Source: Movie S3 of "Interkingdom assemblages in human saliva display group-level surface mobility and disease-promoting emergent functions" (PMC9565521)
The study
The authors let the fungus Candida albicans and the bacterium Streptococcus mutans form mixed groups ("assemblages") in human saliva, let these attach to saliva-coated hydroxyapatite, a stand-in for tooth enamel, and film them under flow by confocal microscopy as biofilms develop.

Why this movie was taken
It is the fungicide condition, to be compared with bacteria alone and with untreated assemblages. The assemblage was treated with nystatin (250 µg/mL for 30 min), a fungicide without antibacterial effect, used to inactivate C. albicans. Medium with 25% saliva and 1% sucrose then flowed over it at 37 °C. Cyan: C. albicans SN250 expressing tdTomato. Green: S. mutans UA159 labelled with Syto9, also supplied in the medium. Side views (orthogonal projections), three stacked panels: merged, C. albicans only (C.a.), S. mutans only (S.m.). The dashed line in each appears to mark the surface. Imaged every 30 min; printed clock 0 to 450 min. Scale bar 50 µm.

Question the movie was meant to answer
After nystatin treatment, how do the fungal and bacterial parts of the assemblage change in shape, size and position over time?

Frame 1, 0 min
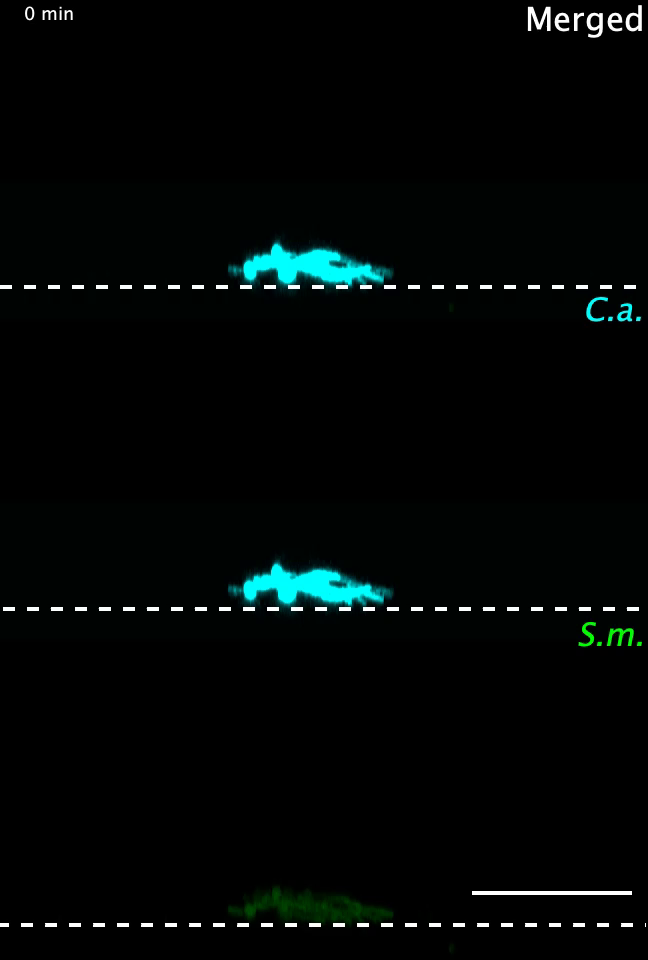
The assemblage is a small community of *C. albicans* cells with *S. mutans* bound among them, resting on an enamel-like surface and fed saliva and sucrose at 37 °C. In other work, *S. mutans* glucosyltransferases bind fungal cell-wall mannans and turn sucrose into sticky glucans that glue the partners together and to the surface, while live *C. albicans* extends hyphae that enlarge the scaffold. Nystatin binds ergosterol and permeabilises fungal membranes; bacteria lack ergosterol and should be spared. The experiment therefore asks what the bacteria can build when the fungal body is present but should no longer grow.

At the start, the fungus makes up most of the detectable assemblage, a flat mound about 50 µm long and 10–15 µm high that touches the surface only in places. Its elongated, branching edges suggest that some filaments formed before treatment. The strong tdTomato signal shows that fungal protein remains, not that the cells are alive, since a stable reporter can persist in killed cells.

The Syto9 signal is weak and follows the fungal outline, consistent with sparse bacteria on the fungus. Syto9 entering permeabilised fungal cells, or tdTomato bleed-through, could also contribute. The surrounding surface is nearly bare, so almost no bacteria have colonised it independently.

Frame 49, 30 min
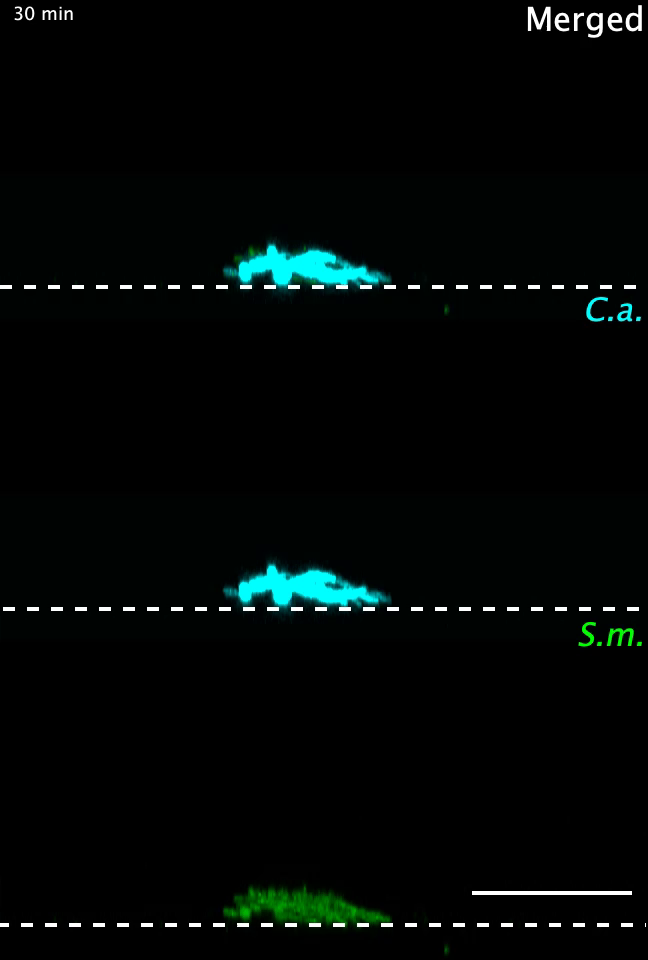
The *S. mutans* cells in the assemblage are now much easier to detect, while the *C. albicans* scaffold shows no growth. Syto9 signal has brightened across the mound and become granular, and it now extends slightly beyond the tdTomato outline, over one shoulder of the fungus and in a gap beneath it. Neither bleed-through nor dye inside these fungal cells readily explains signal there, so at least part of it is probably genuine bacteria.

Growth alone is unlikely to explain such a large rise, since 30 minutes allows roughly one bacterial division at most. Bacteria already present are probably taking up Syto9 from the medium, perhaps with some early division.

The fungus keeps the same lobes and branches, with no new filaments. Active hyphae in other work commonly extend several micrometres in this time, so the stillness fits nystatin inactivation, though a growth lag is still possible. The surrounding surface remains almost bare, leaving the fungal body as the main bacterial foothold.

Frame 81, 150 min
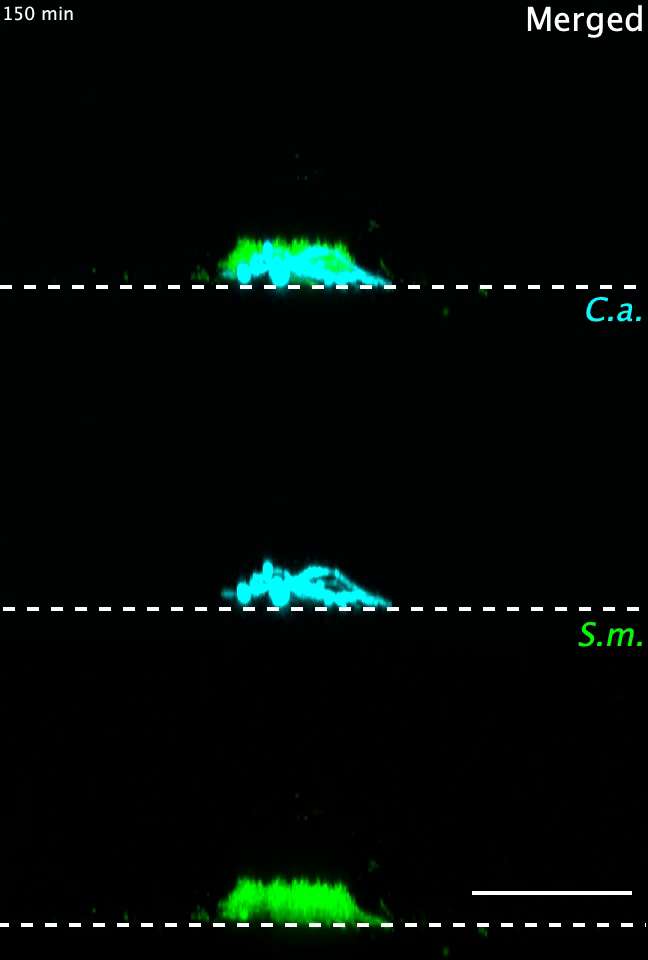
The *S. mutans* population is now building on the fungal scaffold, which itself shows no clear growth. The bacteria first thicken over the shoulder away from the tapered end, then cover the crown and fill spaces between filaments, so their cap rises from about 11 to 15 µm and extends past the fungal outline. This gradual outward spread points to division, probably helped by recruitment from the medium and by glucans made from sucrose (not labelled here), though continued Syto9 uptake may add brightness. The thin tail gains little.

The *C. albicans* filaments put out no new branches. Two hours without extension makes a simple growth lag less likely and supports nystatin inactivation. The scaffold is only slightly rearranged: its tail settles about 1 µm onto the surface, while its crown and arched filament rise 1–1.5 µm and gaps open between branches. Total tdTomato signal does not fall, so the gaps are better read as filaments starting to part, probably as bacteria fill the space between them, than as bleaching or reporter loss.

A few small bacterial clusters appear on the surface beside the mound, but most expansion remains on the scaffold, so fungal growth is not needed for this early bacterial accumulation.

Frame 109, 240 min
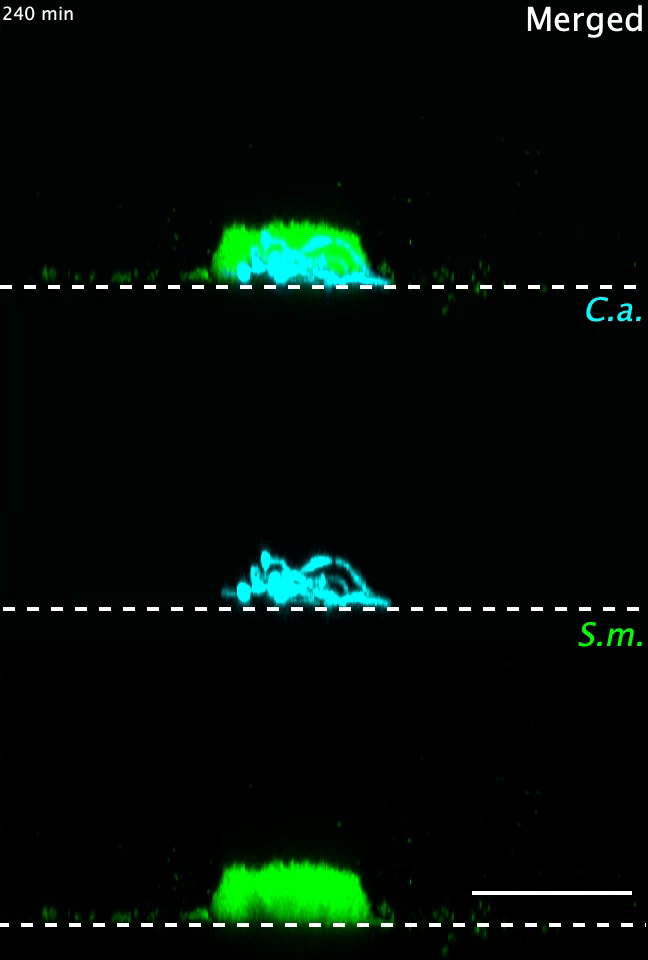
The *S. mutans* population is now thickening into a compact dome that engulfs most of the fungal scaffold and appears to be deforming it. Over 90 minutes the bacterial mass rises steadily from about 15 to 20 µm and widens at both flanks, leaving mainly the thin fungal tail exposed. This coherent expansion fits division within a sticky matrix, probably glucan made from sucrose, with some recruitment from the medium.

The *C. albicans* cells near the base stay put and the scaffold's footprint does not lengthen, but its upper filaments rise about 3 µm and the space beneath the arched filament widens as *S. mutans* signal occupies it. Bacterial growth is probably pushing the filaments apart; slight residual fungal growth is harder to exclude. The tdTomato signal as a whole still does not fall, so the widening gaps come from displacement and not from a fading reporter.

Bacterial clusters are spreading across the neighbouring surface but remain only a few micrometres tall, so the scaffold still supports far more accumulation.

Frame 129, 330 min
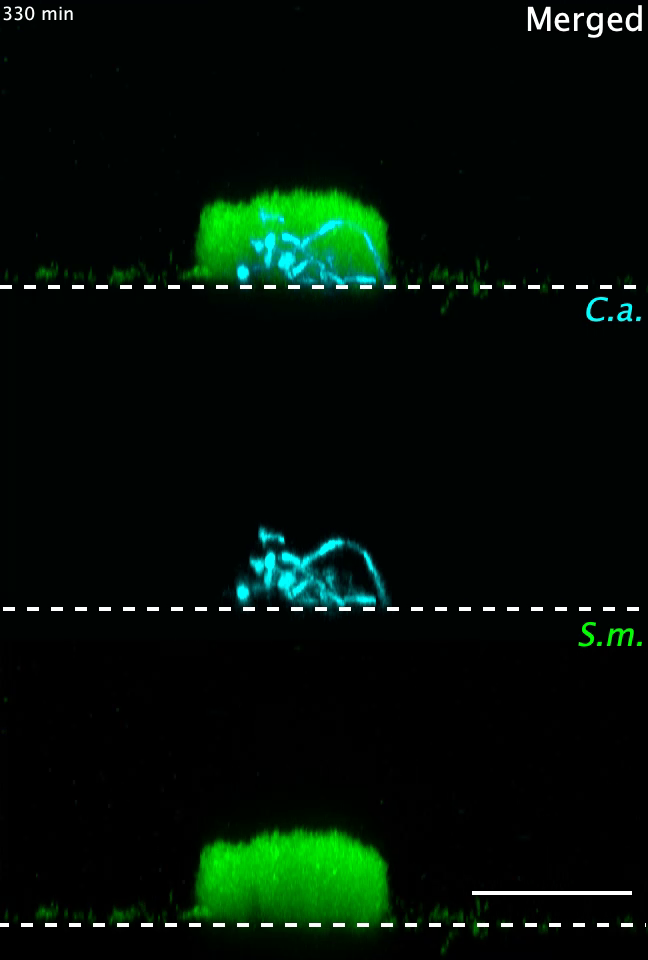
The *S. mutans* community is growing faster and carrying parts of the inactive fungal scaffold upward inside it. The dome rises from about 20 to 30 µm, twice the previous interval's gain, and widens from about 48 to 60 µm, enclosing the once-exposed fungal tail. If the unseen depth grew in proportion, volume slightly more than doubled in 90 minutes, plausible for division within a sticky matrix.

The round *C. albicans* cell at the base stays in place while the uppermost fragment rises about 7 µm and separates visibly from those below. The arched filament bows upward and outward without lengthening the footprint, and its length in side view grows from about 33 to 38 µm. Bacterial pushing could stretch it or swing it into view, though slight fungal extension would look the same. Total tdTomato signal, which had held up until now, begins to fall, through bleaching, reporter loss or light loss in the thicker dome.

Syto9 dims toward the base of the dome, while the low neighbouring clusters keep their brightness. The loss therefore goes with depth inside the dome, as expected from limited dye access or light scattering, and need not mean bacterial death.

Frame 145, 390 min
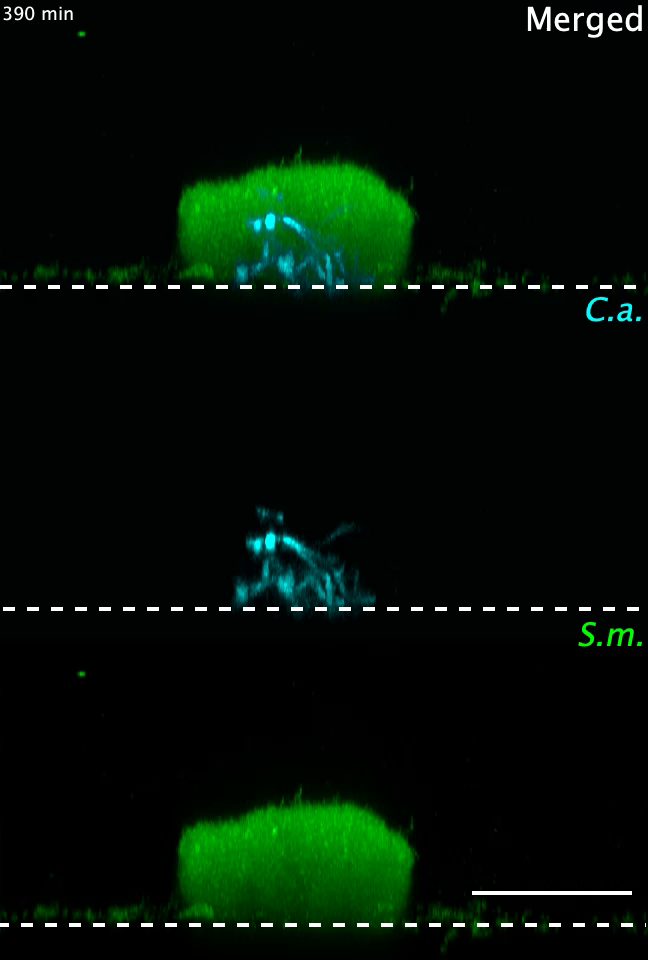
The *S. mutans* dome is expanding from within, and mostly from below its fungal passengers. In 60 minutes it rises from about 30 to 39 µm and widens from about 60 to 73 µm, close to a doubling in volume if the unseen depth kept pace. The bright *C. albicans* cells at mid-height are lifted about 7–8 µm and the uppermost fragment about 7 µm, nearly as much as the dome surface above them, while the lowest cell stays put. Surface recruitment alone would bury these cells without lifting them, so growth or glucan accumulation beneath them is probably pushing them up. The dim lower Syto9 signal is therefore poor evidence of bacterial death.

The fungus shows no clear new hyphae. Its arch, still well marked at 360 min, is reduced by 390 min to a faint, raised strand, while the mid-height cells at similar height stay bright. General bleaching or depth-related light loss would not pick out one filament, so local reporter loss, as from a ruptured cell, or movement out of the imaged section fits better.

In side view the advancing flank overlaps a neighbouring bacterial cluster; the cluster stays brighter than the dome's base, so it may lie in front or behind instead of being overrun. Thin tufts on the crown may be *S. mutans* chains.

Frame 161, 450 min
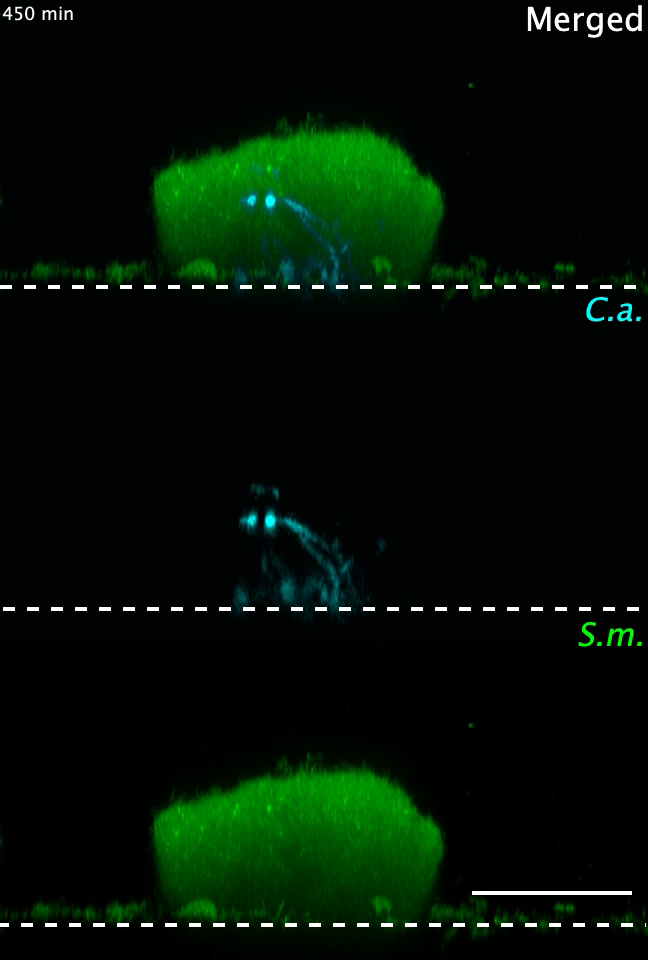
The *S. mutans* community keeps growing at nearly the same relative rate, carrying the nystatin-treated fungus as passive cargo. In 60 minutes the dome rises from about 39 to 50 µm and widens from about 73 to 91 µm, again near a doubling if the unseen depth kept pace.

The mid-height *C. albicans* cells rise another 7 µm and the topmost fragment about 7 µm, while the layer directly above the mid-height cells thickens by only about 2 µm. Most of the height gained here is therefore added below them, probably by division and glucan production. The basal fungal cells stay anchored. The thin strand under the lifted cells fades, but a forked filament still runs from the base almost to them; its foot stays in place and its upper end rises, so its length in side view grows from about 25 to 32 µm. It is probably being tilted upright or stretched, though slight extension is not excluded. No new hyphae appear.

The flanks now overhang, perhaps because adhesion restrains the base while upper bacteria receive more sucrose, though weak basal signal could exaggerate this. Surface clusters spread but stay below about 8 µm, so the inactive scaffold appears to have served as a foothold without needing fungal growth.

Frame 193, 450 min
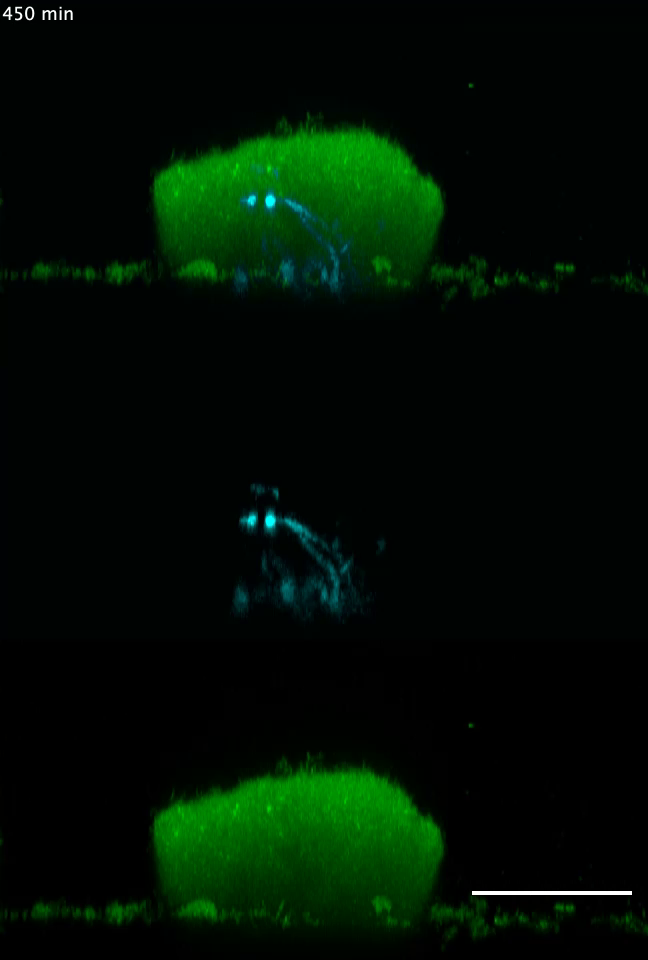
The biofilm has not advanced here: the clock stays at 450 min, and the *S. mutans* dome and *C. albicans* scaffold are the same as before, so this gives no new evidence of growth, arrest or bacterial death.

The held view does show how the fungal scaffold is arranged. A forked filament about 30 µm long runs from near the basal cells to within a few micrometres of the bright mid-height pair, so the lifted and anchored cells may still belong to one connected structure. Since the original mound was only 10–15 µm high, this filament was probably lying flatter and has been tilted upright, or stretched, as bacteria and matrix accumulated around and beneath it. Slight fungal extension is not excluded, but the unequal lifting of the scaffold still favours bacterial pushing.

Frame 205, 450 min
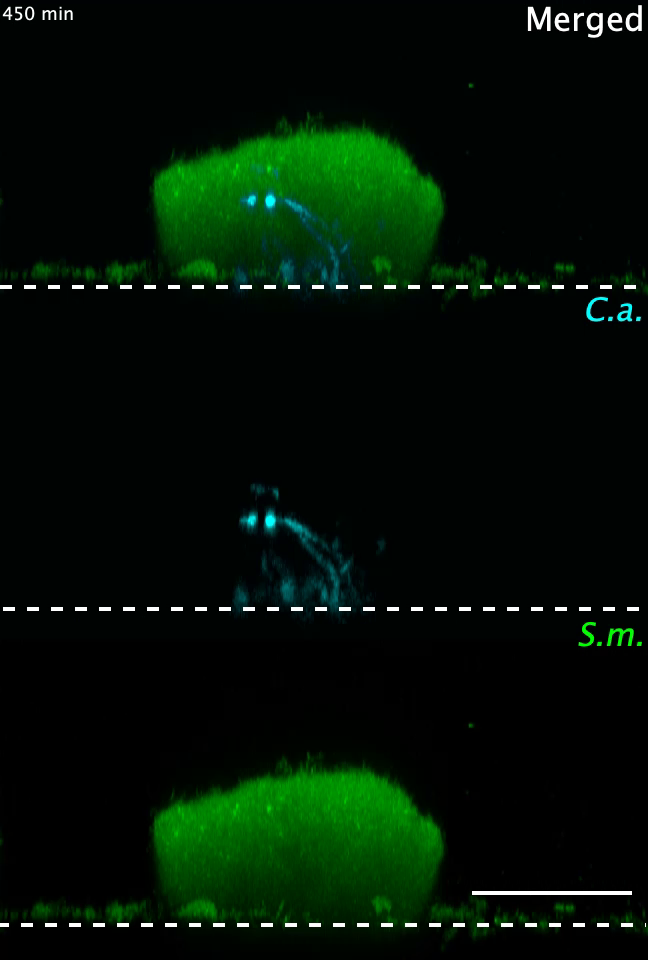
The biofilm has not advanced: the clock stays at 450 min and neither partner has changed, so this adds no evidence about continued growth, arrest or bacterial death.

The marked surface does give the final layout a reference. The *S. mutans* dome reaches about 50 µm above it, while neighbouring bacterial clusters remain under about 10 µm. The basal *C. albicans* signal still meets the surface, whereas the bright mid-height pair sits about 27 µm above it and the topmost fragment about 37 µm, well above the original 10–15 µm mound. The nystatin-treated fungus therefore ends stretched between an attached base and pieces raised within the dome, most simply by bacterial and probably glucan accumulation beneath them. The small amount of signal below the line is probably axial blur or uneven surface, not growth into the substrate. Comparison with untreated assemblages is needed to show what living hyphae would add.

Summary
*S. mutans* builds a dome-shaped biofilm on a nystatin-treated *C. albicans* scaffold that shows no clear growth. At 0 min the assemblage is a mostly fungal mound, about 50 µm long and 10–15 µm high, with weak Syto9 signal. The early brightening by 30 min probably reflects dye uptake more than division. By 150 min bacteria cap the fungus at about 15 µm, and by 240 min they engulf most of it. The dome then reaches about 30 µm high and 60 µm wide at 330 min, and 50 by 91 µm at 450 min. The smooth expansion fits division within a sticky matrix, probably glucan made from sucrose by glucosyltransferases, of which GtfB binds fungal mannans (PMC5472321). Matrix was not labelled, and recruitment from the medium may contribute. Upper fungal pieces rise while basal cells stay attached, so material accumulating beneath them probably pushes them up. Neighbouring bacterial clusters stay under about 10 µm.

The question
The bacterial part is answered clearly for this assemblage. *S. mutans* changes from a thin coating (0 min) to a cap (150 min), a dome (330 min) and an overhanging dome (450 min), centred on the original site. The fungal part is answered partly. Its footprint stays near 50 µm until the tail fades after 360 min and no clear new hyphae appear, but its height grows from about 14 to 37 µm as filaments separate and tilt. Bacterial pushing explains this best; slight fungal extension is not excluded, because two filaments lengthen by 5–10 µm in side view. tdTomato holds up until about 240 min, then fades. The companion movies set the contrast. Untreated fungus nearly doubles its height in 30 min (about 35 to 62 µm), lifting the bacteria off the surface and later carrying them sideways; bacteria alone stay in place and grow into a smaller dome (about 8 to 31 µm high). The nystatin-treated assemblage therefore behaves like the bacteria alone in staying put, and fungal growth is what moves the untreated group. This rests on one assemblage per condition.

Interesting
1. Bacterial growth may mechanically pull the fungal scaffold apart: between 330 and 450 min upper pieces rise about 14 µm while basal cells stay put, and the layer above the mid-height cells hardly thickens, so most added height comes from below. Moderately to fairly sure. Track filaments in 3D with a cell-wall stain, and repeat with dextranase or glucosyltransferase-deficient *S. mutans*.

2. Apparent bacterial volume nearly doubles each hour after 330 min, but bacteria alone grow about 1.8–1.9-fold per hour over the same period. The dead scaffold may therefore give a larger founding population more than faster growth; low surface clusters may simply have started later. Volume is inferred from width and height in single movies. Measure full 3D volumes and compare killed fungus, mannan-deficient fungus and inert beads carrying equal bacterial numbers.

3. A pair of *C. albicans* spots stays bright at 450 min as most of the scaffold fades. Light loss deep in the dome can explain the dim basal cells, but not the arched filament, which was equally high and almost vanished between 360 and 390 min. The pair could be cells that kept intact membranes, or filaments seen end-on. Low confidence. Test with a viability dye, regrowth after nystatin removal and a bleaching control.

